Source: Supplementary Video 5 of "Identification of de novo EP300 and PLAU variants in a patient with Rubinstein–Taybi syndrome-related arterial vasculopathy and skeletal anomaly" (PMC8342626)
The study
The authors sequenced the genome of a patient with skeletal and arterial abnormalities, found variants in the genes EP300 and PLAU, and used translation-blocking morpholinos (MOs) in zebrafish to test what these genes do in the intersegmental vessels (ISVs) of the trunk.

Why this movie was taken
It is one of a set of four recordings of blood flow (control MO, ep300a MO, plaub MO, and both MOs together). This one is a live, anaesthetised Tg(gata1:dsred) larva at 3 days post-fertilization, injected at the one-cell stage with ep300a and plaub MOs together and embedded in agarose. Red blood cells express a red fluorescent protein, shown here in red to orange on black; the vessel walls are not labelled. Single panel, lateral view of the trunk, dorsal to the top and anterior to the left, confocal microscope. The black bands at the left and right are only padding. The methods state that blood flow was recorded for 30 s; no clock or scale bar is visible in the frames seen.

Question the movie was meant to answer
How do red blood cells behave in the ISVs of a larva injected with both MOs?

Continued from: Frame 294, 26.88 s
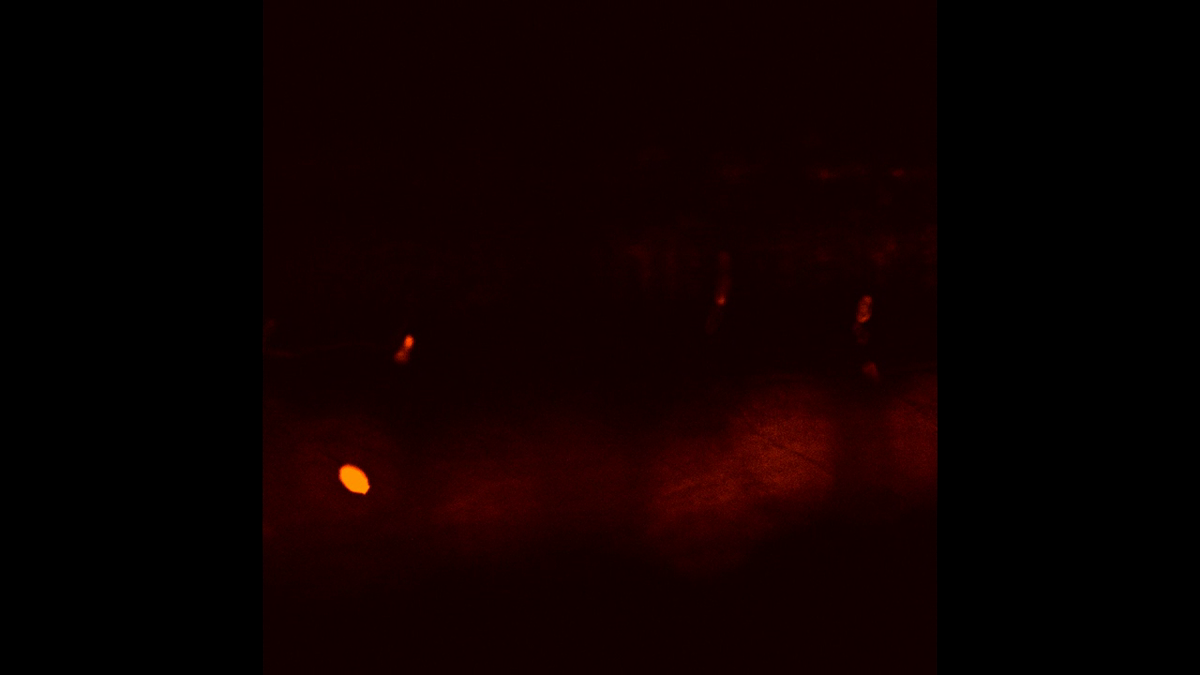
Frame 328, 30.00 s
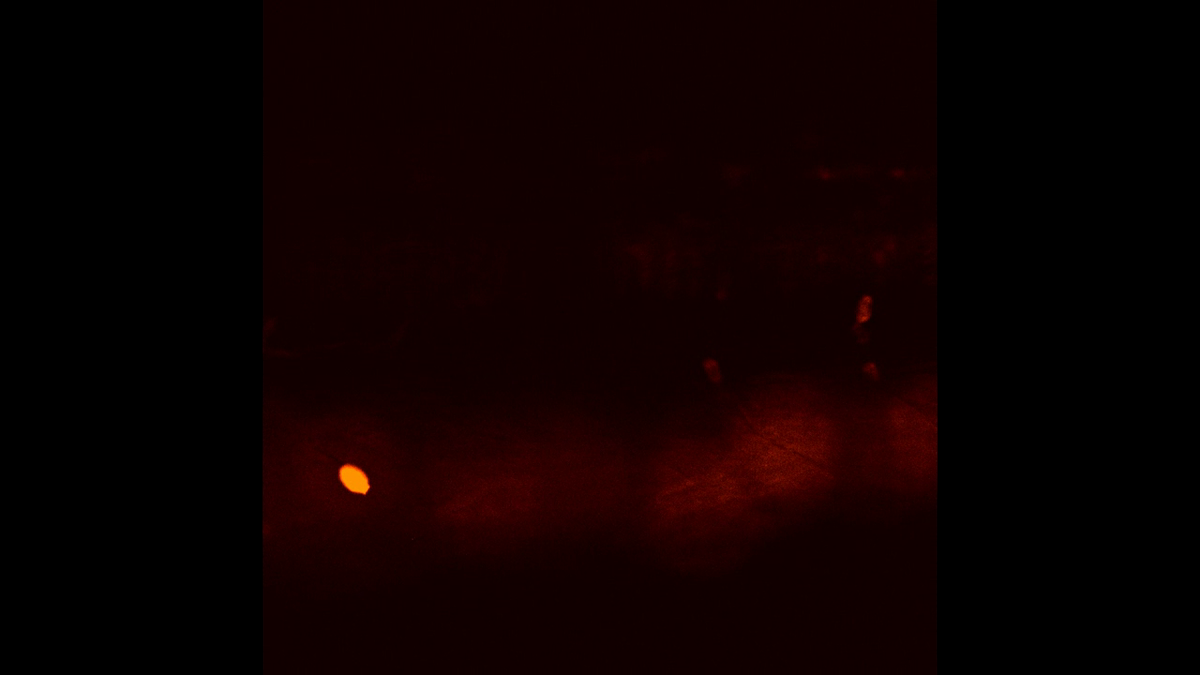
The anterior ISV abruptly resumes dorsal flow. Its nearly stationary erythrocyte climbs half a cell length by 27.43 s, then rises past the tailward turn and dims. A second enters by 27.89 s and rises at roughly four cell lengths per second, then slows near 29.4 s; both have faded near the back by 30 s. The high resistance I inferred was therefore reversible, if present: a lodged cell may have freed, or arterial drive returned.

The nearer posterior ISV follows, its column quickening from about one to nearly two cell lengths per second after 28.4 s. This fits an arterial gain passed on through the dorsal longitudinal vessel, although it is only one instance. Two cells reach the usual turn in succession, and the first fades there.

The most posterior ISV stays stalled for all 30 s. A further ISV should lie midway between the anterior and nearer posterior vessels, which are two segment lengths apart, yet no red cell crosses that segment at any time. This larva therefore shows sparse, fluctuating flow in two ISVs, arrest in a third and no visible cells where a fourth is expected. One larva cannot show that the morpholinos caused this.

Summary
In the trunk of this double-morphant larva, the dorsal aorta should feed arterial ISVs, which connect through the dorsal longitudinal vessels to venous ISVs that drain to the cardinal vein. DsRed-labelled erythrocytes reveal different states in ISVs only a few segments apart. The anterior ISV, probably arterial, carries sparse single cells dorsally in bursts. It is paused until about 2.1 s, slows at about 4.7–5.5 and 6.4–7.7 s, restarts each time, and passes its fastest cell, at about five cell lengths per second, at 13.2–13.9 s. It then holds one nearly stationary cell from about 15 to 27 s and abruptly resumes flow by 27.9 s. Faint cells move from its top tailward along the dorsal longitudinal vessel into the nearer posterior ISV, two segments away, so these two are probably in series. That posterior ISV, probably venous, drains cells ventrally throughout, at about one cell length per second on average. It quickens after 10.4 s, slows to about a third to half a cell length per second between 17 and 19 s, recovers by 20.6 s, slows again at about 26–27 s and quickens after 28.4 s. The most posterior ISV holds the same cells in place for all 30 s, and no red cell appears in the segment between the two working ISVs, where another ISV is expected. Defocused bodies move tailward along the aorta, including while the anterior ISV is nearly stopped, and weak texture below them drifts slowly headward, as venous return would.

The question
Red cells in this larva still pass through ISVs, but they are sparse, mostly in single file, slow and irregular; one ISV is arrested and another shows no cells. Progress shows in the anterior ISV at 2.4–4.5 s, 8.4–12 s and after 27 s, and in the nearer posterior ISV at 6.33–7.52 and 20–30 s. The arrested cells match between 0.00 and 30.00 s. In the control recording from the same study, every ISV in view carries a nearly continuous stream, at roughly ten or more cell lengths per second by a coarse estimate, and no pause of seconds is evident. ISV flow in the ep300a and plaub larvae lies between: most vessels are slower than control, but the ISVs in clear view still carry cells. The comparison therefore fits a stronger defect with both morpholinos. It rests on one larva each, so it cannot give frequency or prove cause; anaesthesia, mounting or general morpholino toxicity could contribute. Unlabelled walls also hide whether lumens are narrowed, blocked or disconnected.

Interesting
First, the most posterior ISV stays stalled while its neighbours restart, and an expected ISV shows no cells. This suggests local blocks or missing connections, though balanced pressures at the two ends of a vessel could also hold cells still. I am confident of the arrest, not its cause; the empty segment could also hold a plasma-only vessel. Crossing to an endothelial reporter and injecting fluorescent dextran would show lumen continuity and plasma flow.

Second, the anterior ISV pauses for up to about 12 s and then restarts. Aortic cells slow with it at about 5 s, but keep moving during the long pause, so local resistance, perhaps a temporarily lodged cell, probably dominates then. The venous ISV sometimes follows the anterior one, as vessels in series would, but it also recovered near 20 s without it, so it must have another supply. One arterial ISV in the plaub recording also pauses for about 2 s, so pausing is not unique to this larva. Simultaneous heart and trunk imaging would separate these causes.

Third, successive erythrocytes tilt, narrow or brighten at the same levels, so the lumen bends or slopes in depth. ISVs in the control recording follow a similar S-shaped course, so this is probably normal anatomy rather than a defect. Three-dimensional imaging of labelled ISVs would show whether the lumen is also narrowed there.

